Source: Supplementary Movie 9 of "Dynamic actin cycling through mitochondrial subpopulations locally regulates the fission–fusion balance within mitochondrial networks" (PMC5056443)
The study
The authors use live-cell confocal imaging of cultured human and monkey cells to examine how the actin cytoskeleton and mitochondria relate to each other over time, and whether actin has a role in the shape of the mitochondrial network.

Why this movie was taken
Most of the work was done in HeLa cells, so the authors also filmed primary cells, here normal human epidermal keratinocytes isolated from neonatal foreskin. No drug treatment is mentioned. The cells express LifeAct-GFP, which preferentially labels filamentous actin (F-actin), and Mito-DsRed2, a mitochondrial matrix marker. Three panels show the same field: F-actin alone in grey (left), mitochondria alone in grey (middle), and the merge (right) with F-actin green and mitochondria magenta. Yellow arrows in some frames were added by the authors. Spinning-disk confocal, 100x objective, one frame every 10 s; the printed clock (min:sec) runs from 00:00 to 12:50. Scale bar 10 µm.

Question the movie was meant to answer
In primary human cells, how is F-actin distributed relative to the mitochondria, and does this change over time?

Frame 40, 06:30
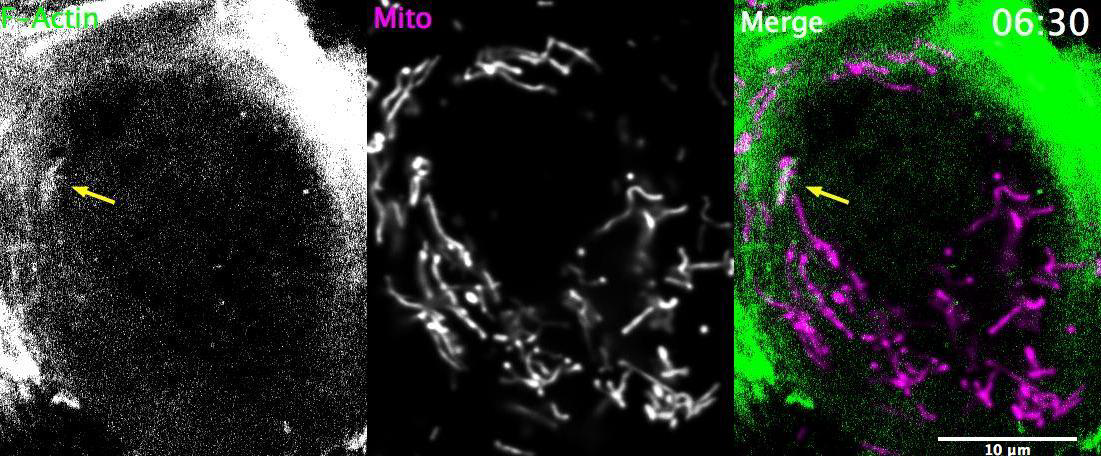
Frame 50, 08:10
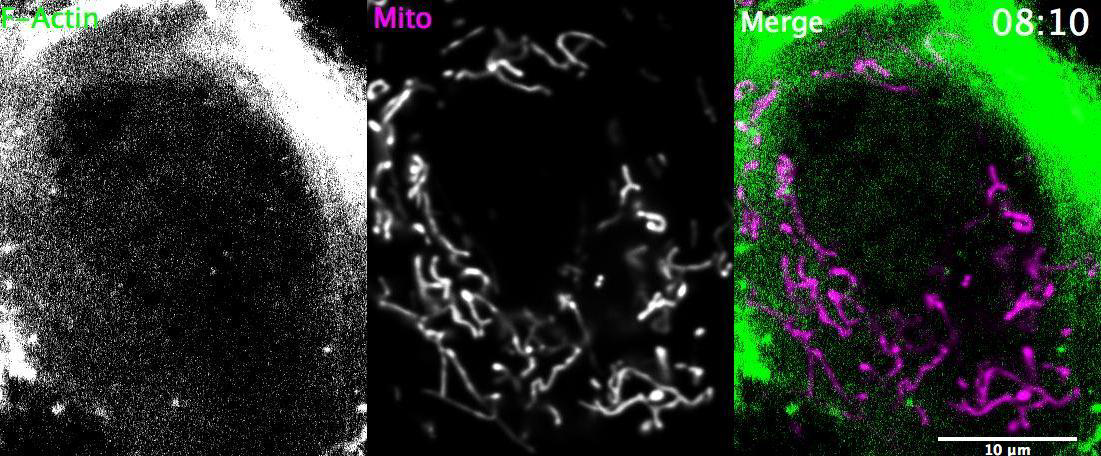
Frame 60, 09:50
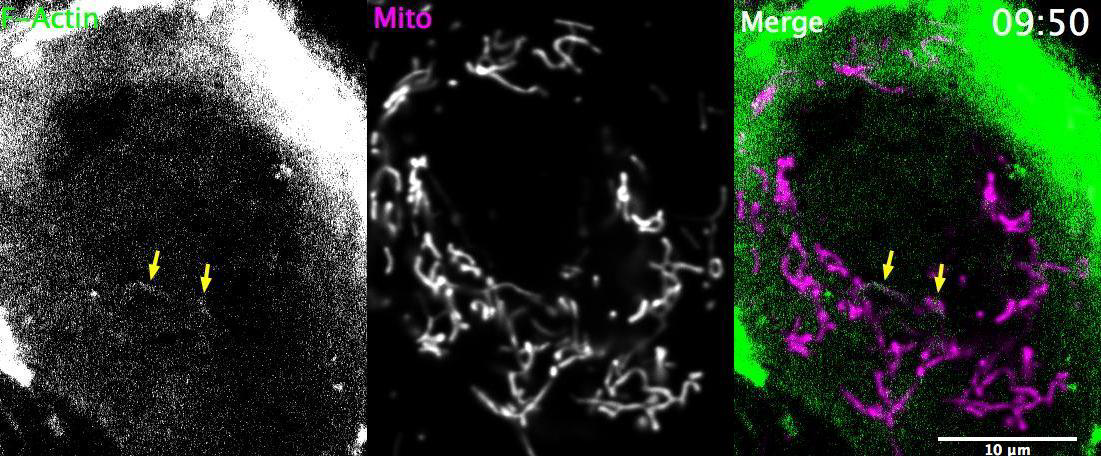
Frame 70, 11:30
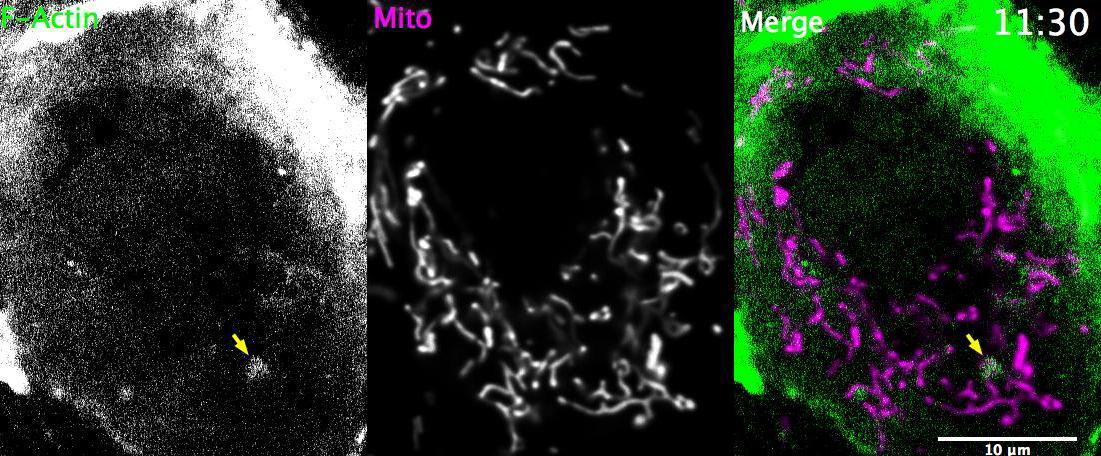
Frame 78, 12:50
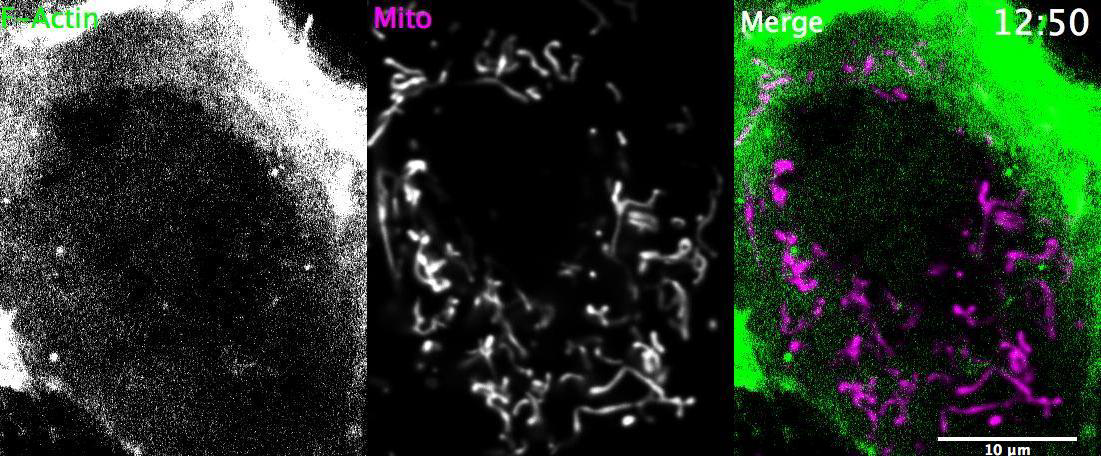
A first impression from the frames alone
Second bout of mitochondrial actin jumps between distant sites and runs opposite to the first. Seen: actin on a group at the nuclear edge (09:00-09:30) overlaps in time with a faint streak beneath the nucleus from 09:30; by 09:50-10:10 actin is beneath the nucleus, then at 11:10-11:20 at three sites on the cortical-band side, then a streak there at 12:00. The first bout instead ran from beneath the nucleus up the bundle side. Inference: the sites lie several micrometres apart yet overlap within tens of seconds, much faster than the early advance of about 3.4 µm per minute allows. That favours several excitable nucleation sites, two fronts, or a front leaving the plane, over one rotor with fixed handedness. Reversal or splitting around an obstacle such as the nucleus would be a notable property of the wave.

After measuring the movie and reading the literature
Mitochondrial actin lights up distant sites, then reverses
In one skin cell, actin coats separate groups of mitochondria 8 micrometres apart for an overlapping 20 seconds or so and later advances the other way round the nucleus, a jumping and direction-changing behaviour that the authors had already reported for this process in general.

The test that would decide why the actin jumps, depth imaging of this cell, does not exist. What follows is one cell, one second bout, one plane.

In this keratinocyte, actin coats small groups of mitochondria for about a minute at a time. The patches are real. The right nuclear edge is positive in frames 55-59 and was silent at the same place for the first 52 frames; the group below the nucleus in the picture follows in frames 58-64; sites on the cortical-band side follow from about frame 66, ending in a streak and then an upper site. No false patch appeared over the nucleus.

Two sites 8 µm apart are positive together, but only in two frames. A stricter blind scan did not catch that overlap; it shows in discs placed by hand and compared with a null. Several later sites had also been active earlier in the movie, so they are not special to this bout.

The direction claim is half right. The first bout moves clockwise, followed blindly in frames 16-24 at about 3.4 µm/min. The second starts at the right edge and next appears at the bottom, which is still clockwise; only the run from the bottom up the right side is anticlockwise.

In other movies, separate patches together occur in three of four: two HeLa cells by measurement and a Cos-7 cell by eye. All three are single planes; the one maximum projection mostly shows a single broad band. That contrast fits missing depth, but it is three against one, and in the HeLa cells the second patch may be an old one fading. A reversal appears in one of four, that same projection; the two single-plane HeLa cells stay clockwise.

The source paper already states that the next patch most commonly formed on either side with equal likelihood, and that apparent jumps were cycling through mitochondria above or below the nucleus. Supplementary Fig. 6 shows this cell's first bout only. The figure cited by the movie legend is another cell.

I commit to ordinary stochastic cycling seen in one plane, about 70% likely. Seen: the patches, a two-frame overlap, the late anticlockwise order. Inferred: the out-of-plane link. Untested: independent nucleation sites and any role of the nucleus as an obstacle. What remains new is only the timing of one unplotted example.

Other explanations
1. Several independent nucleation sites or two fronts as the whole explanation (about 17%). FOR: two patches together in 2 frames, three on the cortical side in frames 68-71, separated patches in 3 of 3 single-plane movies. AGAINST: the authors say max projections filled in the jumps; no clear separated patches in the one projection I opened.
2. One rotor of fixed handedness entering and leaving the plane (about 8%). FOR: left, right edge, bottom fits clockwise travel; s2 and s3 are clockwise. AGAINST: ordered anticlockwise onsets in frames 61-77. A fixed-handed rotor cannot give these unless two turns are confused.
3. Moving mitochondria carrying actin (under 3%). AGAINST: patches fade where they are while others appear.
4. Noise, focus change or drift (under 3%). AGAINST: 0 nuclear false patches, same-place quiet record at the right edge. A slight focus change was not excluded.
5. Nucleus as an obstacle that splits or reverses a front: cannot tell, no test in any of the 5 movies.

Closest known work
PMC5056443 (source; opened): nearest. Same process and same cell; direction changes and apparent jumps are reported and explained for cells in general. Left as new: only the timing of this one cell's second bout (an unplotted example).
PMC11076292 (2024 interphase actin wave; opened by keyword): same wave, control speed 3.7 µm/min; the passages returned do not discuss jumps or reversals.
PMC2851664 (Dictyostelium waves that can change direction; search abstract only, not opened): on the plasma membrane, not mitochondria.

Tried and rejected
Rejected: that the whole second bout is opposite to the first. Set aside: keratinocyte kymographs, which did not separate from the shifted-mask control; the fixed left-side discs, which failed to recover bout 1 and were replaced by the blind scan (recovers frames 16-24 only). The first attempt at the four-movie table failed from a coding error and was rerun. Corrected: an earlier claim that the blind scan also showed the overlap; it did not. Drift, saturation (8-9% of actin pixels) and static background were checked. Movies s5-s8 were not opened.

